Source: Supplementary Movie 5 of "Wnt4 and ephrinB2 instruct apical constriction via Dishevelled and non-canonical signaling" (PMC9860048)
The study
The authors use Xenopus laevis embryos to ask which signalling proteins act in neural tube closure, when the flat neural plate folds and its two edges meet at the midline. They deplete or re-express candidate proteins and watch embryo shape, cell shape and actin.

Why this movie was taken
Wnt4, a secreted signalling protein, is one candidate. Besides morpholino knockdown, the authors target the gene with CRISPR/Cas9 as an independent loss-of-function test. Whole living embryos are filmed in colour with no fluorescent marker; brown is natural pigment. Left panel: control embryo given Cas9 alone. Middle and right panels: two embryos given Cas9 protein (1 ng) plus Wnt4 guide RNA (200 pg). Injection was at the one-cell stage, so these are F0 embryos. The drawing above the panels shows the injection and a schematic of the neural plate at stages 13, 14 and 17. Stated span is stage 13 to 20, one frame per 10 min; no clock is printed. Scale bar 500 µm (the file description prints "mm", presumably µm).

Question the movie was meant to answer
How does the dorsal surface of the embryo change over neurulation with Cas9 alone, and is it the same or different when Wnt4 is targeted?

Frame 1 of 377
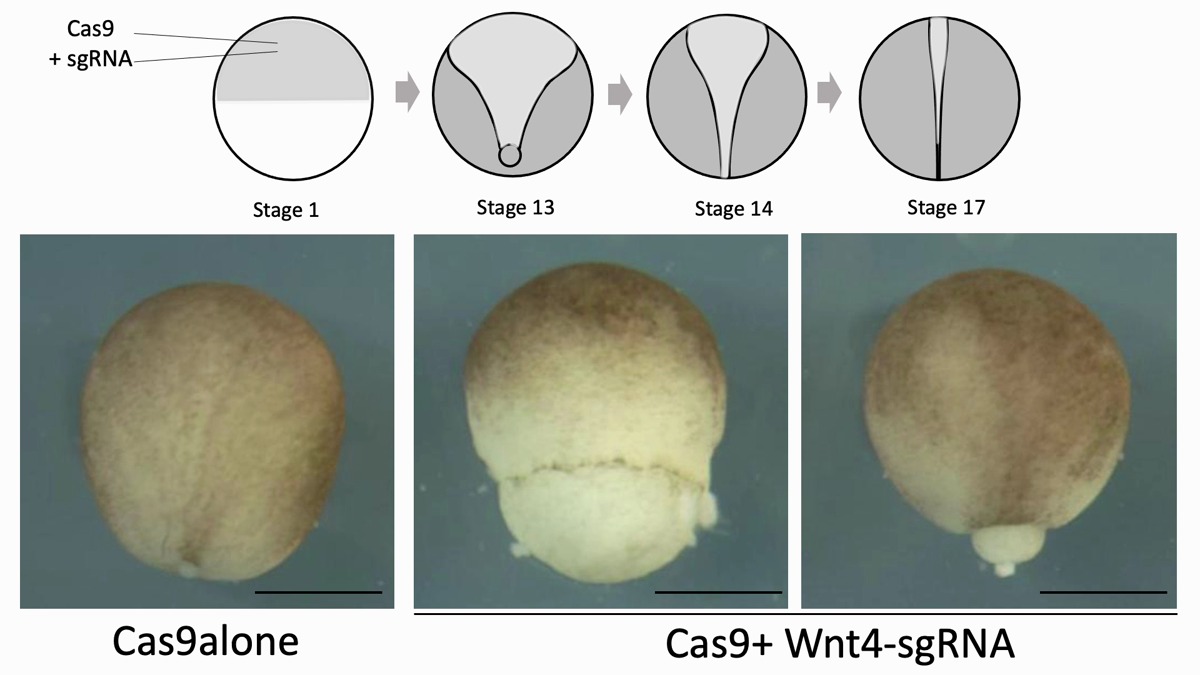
These are Xenopus embryos at the passage from gastrulation to neurulation. Normally mesoderm and endoderm move inside through the blastopore, whose lip closes over the yolky vegetal cells. Convergent extension then narrows and lengthens the dorsal tissues, while neural plate cells constrict their apices so that the edges rise as folds and fuse at the midline. Wnt ligands can steer such movements through non-canonical signalling, and targeting Wnt4 asks whether this ligand is needed.

The Cas9-alone embryo has internalised its yolk: ectoderm covers it, the blastopore is reduced to a small pigmented pit at the posterior end, and a faint midline runs forward from it across a still open, flat plate. Both Wnt4-targeted embryos still expose yolk. In the middle one, a broad mass bulges beyond a dark, irregular lip, probably pigment concentrated in apically constricted bottle cells; in the other, a small plug protrudes. Neither shows clear neural folds.

The targeted embryos therefore start with incomplete blastopore closure, so any later neural defect could be partly secondary to failed gastrulation. Their differing severity would fit mosaic F0 editing, but injection toxicity or off-target cutting remains possible, and the loose pale material beside the yolk may be shed cells.

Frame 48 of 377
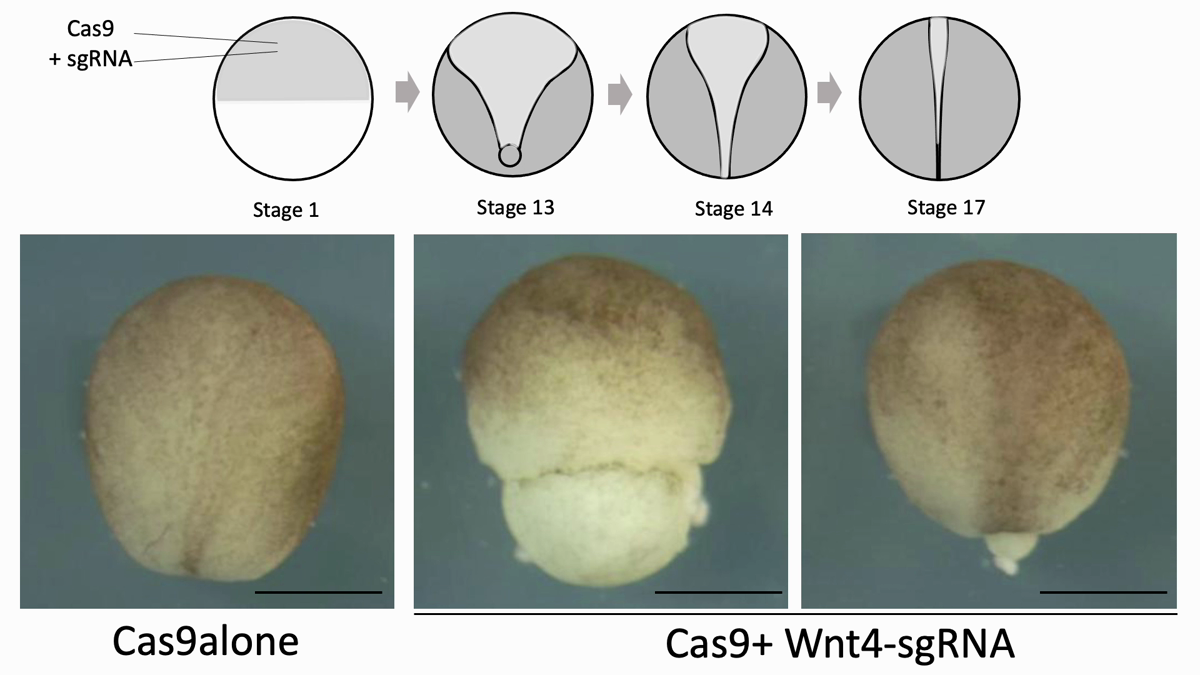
Blastopore closure is continuing in both Wnt4-targeted embryos, while the Cas9-alone embryo has moved on to shaping its neural plate. In the control, the midline groove sharpens and a pigmented streak extends forward from the closed blastopore as the body becomes slightly longer and narrower. This fits convergent extension, with pigment probably concentrating where cell apices shrink, but raised folds are not yet distinct.

In the less affected targeted embryo, the exposed yolk plug narrows from about 260 to 165 µm, so gastrulation there looks delayed rather than failed, which softens my earlier wording. The dark band leading to the plug was already present at the start and only stands out more, because the flank on one side has become paler; I cannot tell whether it marks the dorsal midline or just uneven pigment. In the severe embryo, the lip tightens modestly around the yolk, leaving a waist beneath a bulging ectodermal shoulder. Most of that yolk stays outside. Constriction therefore persists, probably through lip tissue that still converges, but it is too weak or too late to enclose the mass. Neither targeted embryo shows folds.

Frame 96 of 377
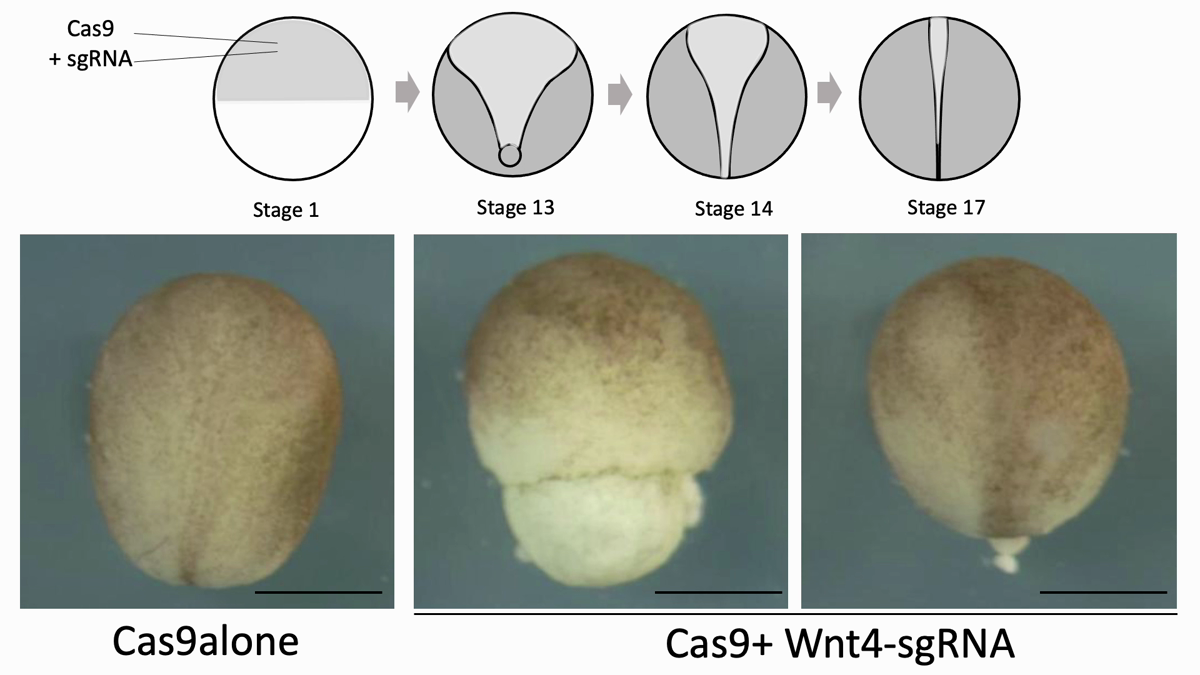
The Cas9-alone embryo keeps elongating slowly, becoming slightly longer and narrower, while its midline groove stays continuous with the closed blastopore. This fits ongoing convergent extension of the neural plate and underlying mesoderm. Its folds are still not clearly raised, so the plate is being shaped rather than closed.

The less affected targeted embryo goes on enclosing its yolk: the plug narrows to roughly half its width at frame 48. The pale clump at its tip, present since the first frame, now stays the same size and in the same place while the plug shrinks, so it is probably a group of shed cells and not part of the plug being drawn in. The dark band leading to the blastopore does not change. A pale patch beside it is material drifting past out of focus, so it says nothing about the tissue, and the choice between dorsal midline and uneven pigment stays open. No paired folds flank the band.

In the severe embryo, the lip advances slightly and the yolk's neck narrows a little, but most of the yolk remains outside. The lip probably still generates some tension, but the exposed yolk may physically hold the rim apart. Failed neural shaping here therefore cannot be assigned to the neural plate alone.

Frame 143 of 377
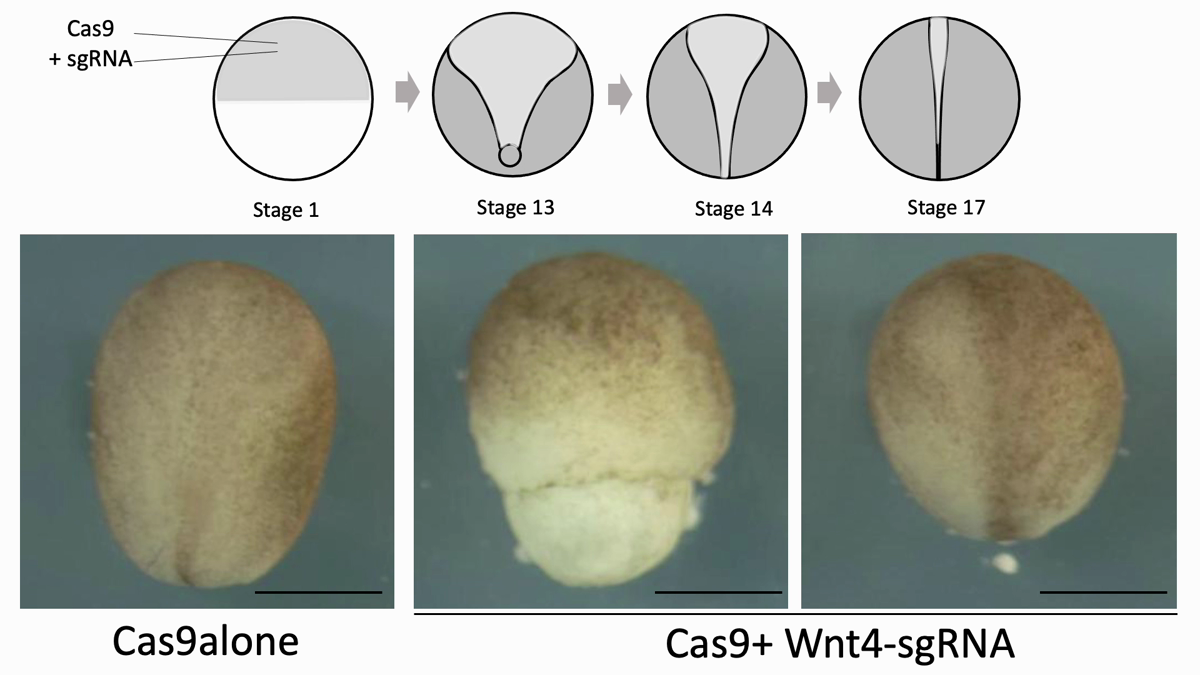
The less affected Wnt4-targeted embryo finishes closing its blastopore. The last of the yolk plug narrows and disappears behind the rim, which now lies almost flush. The pale clump outside is not a remnant of this step: it sat at the plug's tip from the start and stays where it was as the embryo withdraws from it, so it is probably shed cells. Gastrulation here is late but nearly complete, so the continued lack of folds is harder to blame on exposed yolk alone. Closure does not prove that convergent extension is normal, however, because ventralised embryos without neural plate, notochord or somites still close the blastopore by convergent thickening [PMC5896886]. The dark band and its flanks look as they did before, so whether the band is the dorsal midline remains undecided.

The Cas9-alone embryo lengthens and narrows by about another 3–4% each, consistent with convergent extension. A diffuse patch over the posterior midline is out-of-focus drifting material and not a wider pigmented streak. Raised folds are still not distinct.

In the severe embryo, the lip advances slightly and the exposed yolk shrinks a little, so slow closure continues, still far from complete.

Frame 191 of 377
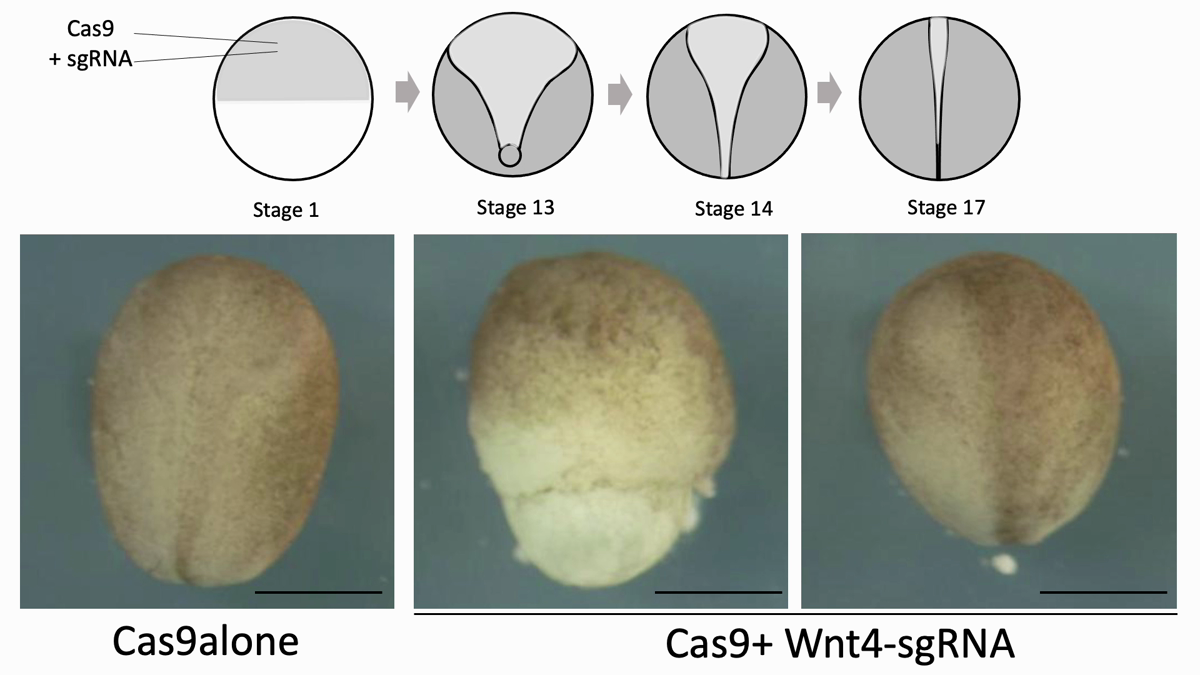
The Cas9-alone embryo continues to reshape its neural plate gradually. It lengthens by about 1% without narrowing further, and its midline groove can be followed farther forward from the posterior pit. The paler dorsal strip beside the groove now stands out more clearly from the darker flank, which may mark the emerging edge of the plate, but raised folds approaching each other are still not visible. Continued axial extension is the likeliest driver, although the outline of the whole body no longer shows convergence.

In the severe Wnt4-targeted embryo, the lip creeps a little farther over the yolk and the waist beneath the ectodermal shoulder becomes shallower. The covering tissue is therefore still spreading or converging, though a large yolk mass remains outside.

The less affected embryo begins to elongate once its blastopore has closed: its body becomes about 2% longer and 1% narrower, with a tapering posterior end. That matches the control's lengthening over the same interval and suggests that convergent extension is late here and not absent, although a slow roll could change the outline too. Its dark band persists without paired folds. This embryo still favours a neural-shaping defect beyond exposed yolk, but late neurulation cannot yet be separated from failed neurulation.

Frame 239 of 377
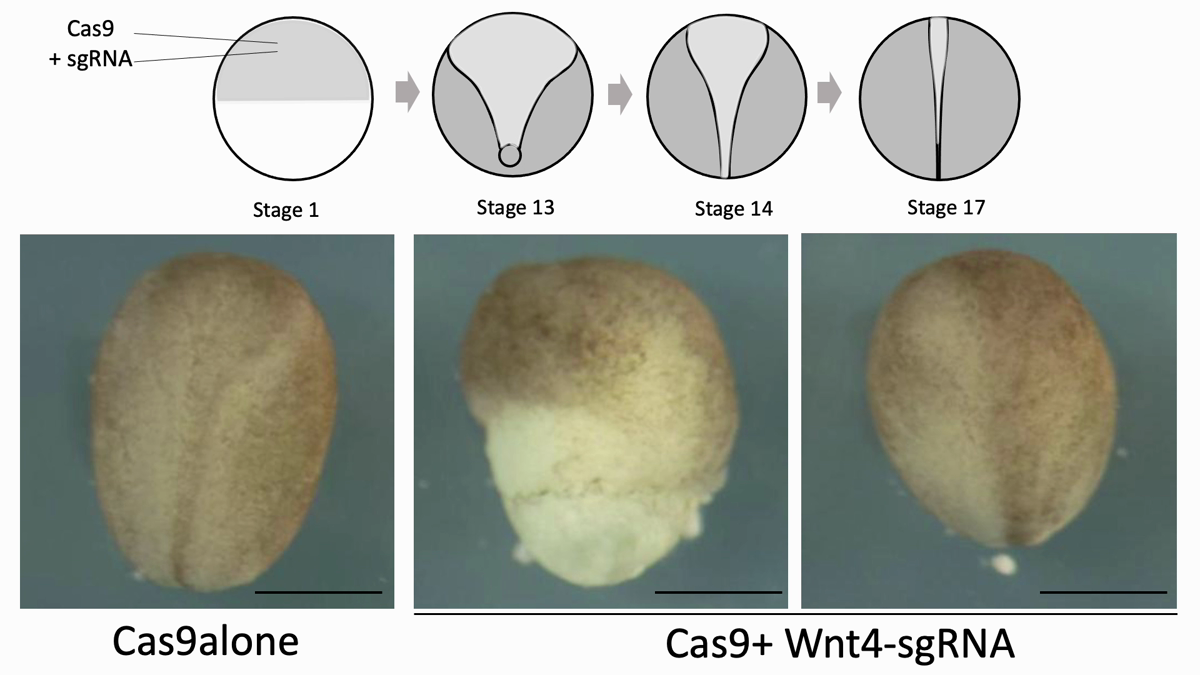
The Cas9-alone embryo moves from shaping its neural plate toward bending it. The posterior midline groove deepens into a longer, darker line bordered by a paler ridge, and a boundary now flares outward toward the head on one side. This resembles one edge of the keyhole-shaped plate, so I read it as an emerging neural fold, probably raised by apical constriction and continuing convergence. The opposite edge is less clear and the plate is still open.

In the severe Wnt4-targeted embryo, the lip nearly stalls while the ectodermal cap bulges. Its pigmented flank moves outward by about 40 µm, and the pigmented area beside it darkens and overhangs the pale tissue with a sharpened border. The cap grows slightly wider, so contraction of the surface alone would not explain this; fluid swelling a cavity behind an unclosed rim is possible, as is a partial roll that brings more pigmented surface into view. Remodelling therefore continues, but without organised midline folding.

The less affected embryo keeps elongating, about 2% longer and nearly 3% narrower, and its band loses contrast anteriorly. Its axis is therefore extending about as fast as the control's in this interval, yet no paired folds appear as the control's does. What separates the two is plate bending more than body lengthening, though delay remains possible.

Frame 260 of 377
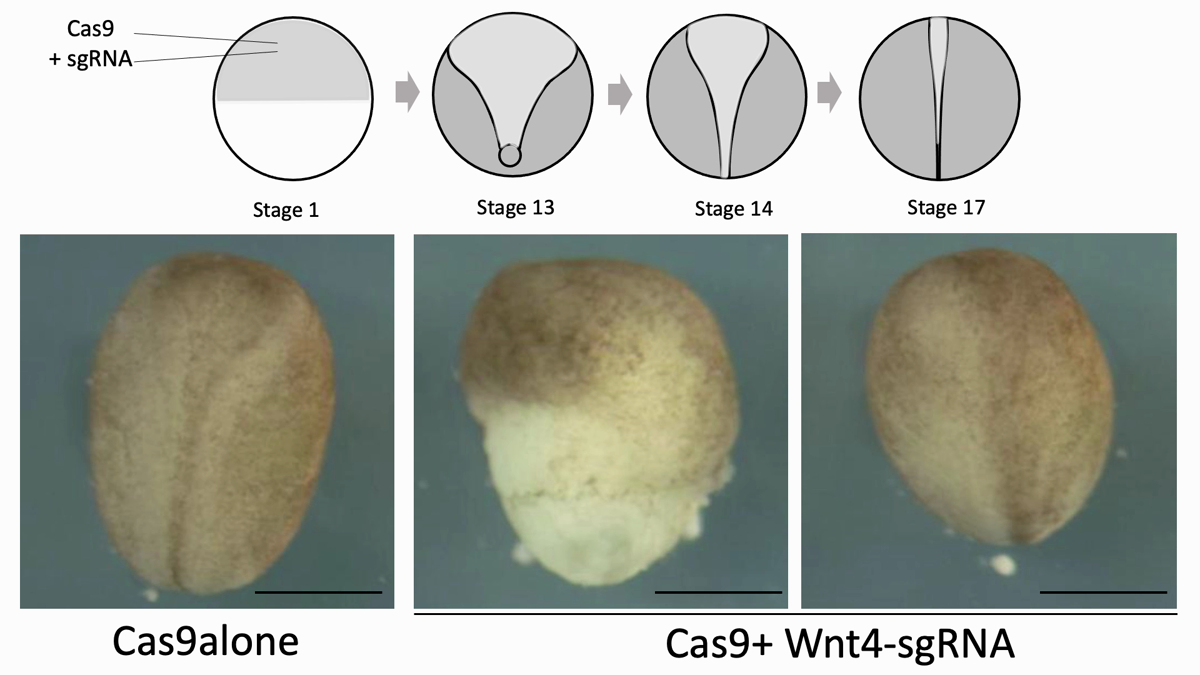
The Cas9-alone embryo continues bending its neural plate, but only slightly in this interval. Its posterior groove becomes a little narrower and crisper while the body lengthens by about 1% and keeps its width, which fits apical constriction at the groove more than further narrowing of the whole dorsal side. The dark line runs forward from the closed blastopore and appears to join the boundary flaring toward the head. Part of what I called the midline groove may therefore be the inner slope of one neural fold. The opposite fold is still indistinct, and closure is not visible.

The severe Wnt4-targeted embryo is essentially static: the lip stays in place around the exposed yolk and the pigmented shoulder keeps its shape. That supports stalled closure, probably because rim tension is balanced by the yolk's resistance, although loss of contractility would look similar. The less affected embryo retains its single diffuse band with no paired folds and no clear elongation. An interval this short cannot distinguish arrest from slow progress in either targeted embryo.

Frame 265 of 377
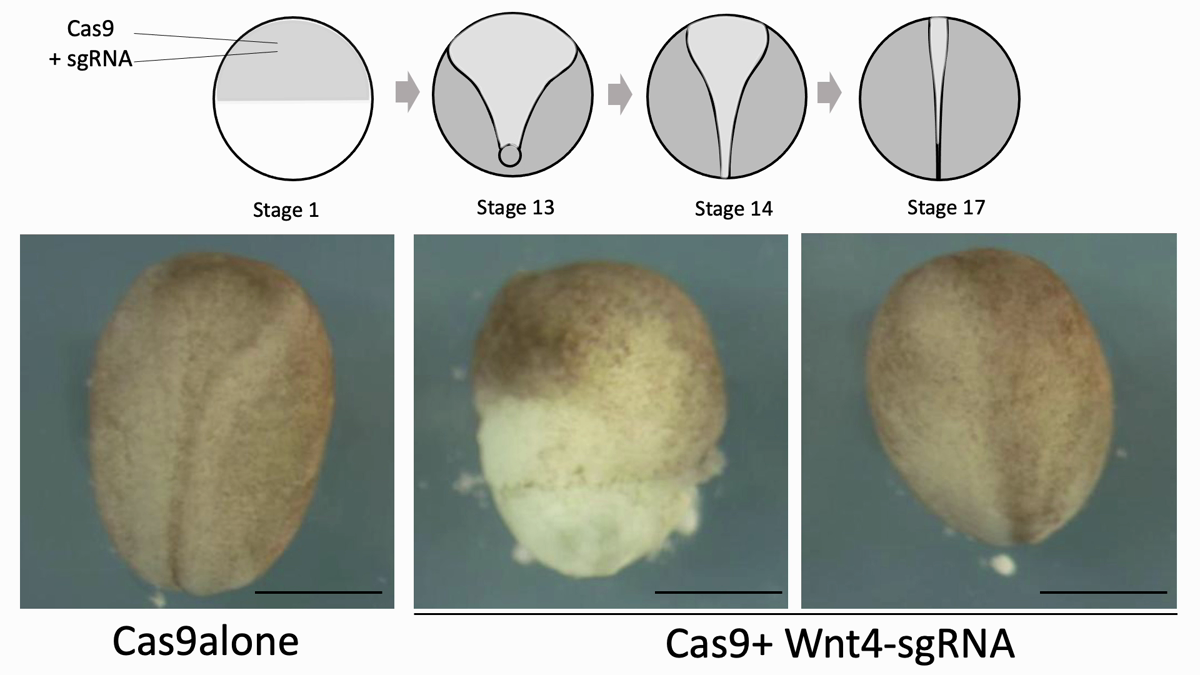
The severe Wnt4-targeted embryo abruptly deflates or contracts after its near-static stretch. From one recorded image to the next, nominally 10 min, it loses about 9% of its projected area: its maximum width falls by about 7%, its length by only about 3%, and the overhanging shoulder draws in, so the flank runs more smoothly into the exposed yolk. The loss is in the ectoderm-covered cap. The lip is drawn back toward the cap and slightly more yolk shows, so this is the opposite of a burst of blastopore closure. Fresh pale clumps lie beside the rim and flank, which suggests shed cells or leakage. Fluid escaping from an internal cavity through damaged tissue would explain the sudden shrinkage; in normal neurulae, puncturing the archenteron lets most of its fluid out and the cavity collapses [PMC10182286]. A surface-wide actomyosin contraction is possible, and a roll of the embryo could account for part of it. My balanced-tension reading of the stall now looks less secure, because the embryo may be losing integrity, and its missing folds become weaker evidence for a specific Wnt4 role.

In the Cas9-alone embryo, the neural fold boundary flaring toward the head becomes slightly clearer, with the plate still open. The less affected targeted embryo is unchanged.

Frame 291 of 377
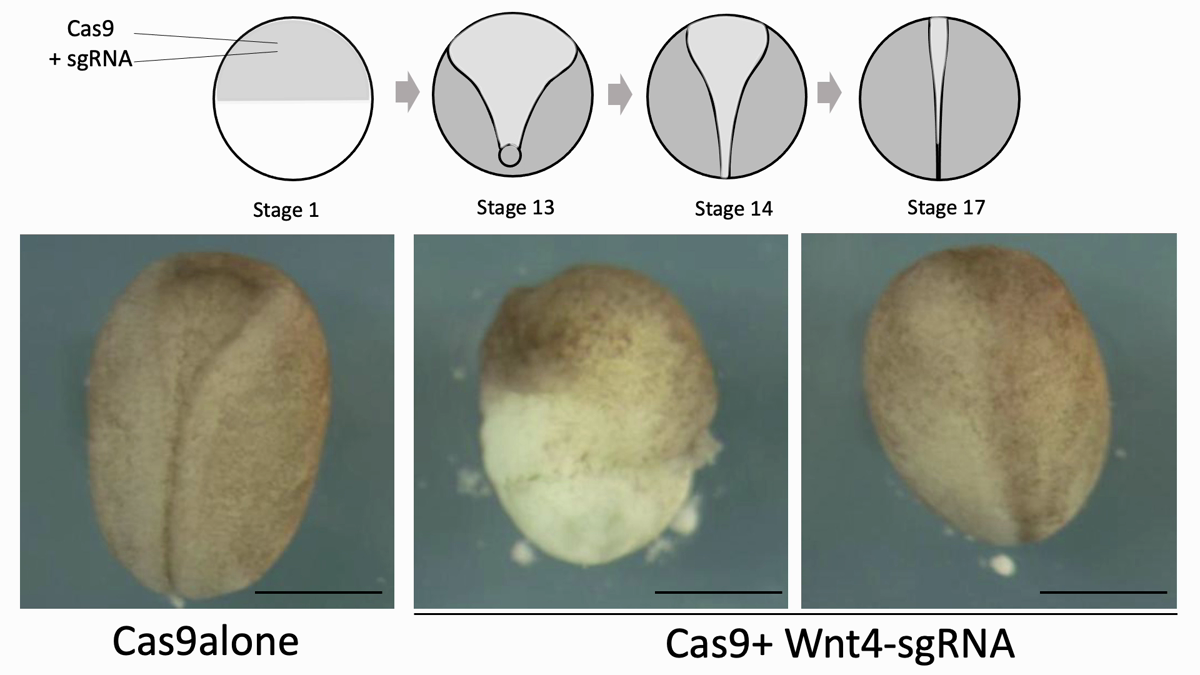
The Cas9-alone embryo now raises its neural fold clearly. The boundary flaring toward the head changes steadily from a faint edge to a crisp shadowed ridge, and a dark crescent deepens across the front of the plate. Pigment concentrating in shrinking apices, together with shading in the hollow, would explain this, so the anterior plate is probably hinging inward. Posteriorly the groove is reduced to a narrow line, as if its walls are close together, but fusion cannot be seen and the opposite anterior fold remains weak.

The severe Wnt4-targeted embryo keeps shrinking, losing about another 11% of its projected area in steps that get smaller, with a notch appearing above its pigmented shoulder. The exposed yolk hardly changes, so it is the ectoderm-covered part that empties, and the lip is drawn farther back toward the cap with no new yolk enclosed. The lack of recovery after the abrupt drop fits draining of an internal cavity, or slow contraction, better than a brief contractile pulse.

The less affected embryo lengthens by about 2%, as the control does, but keeps its single diffuse band without paired folds. Because its yolk is enclosed, it offers the more informative contrast with the control's bending, although developmental delay is still possible.

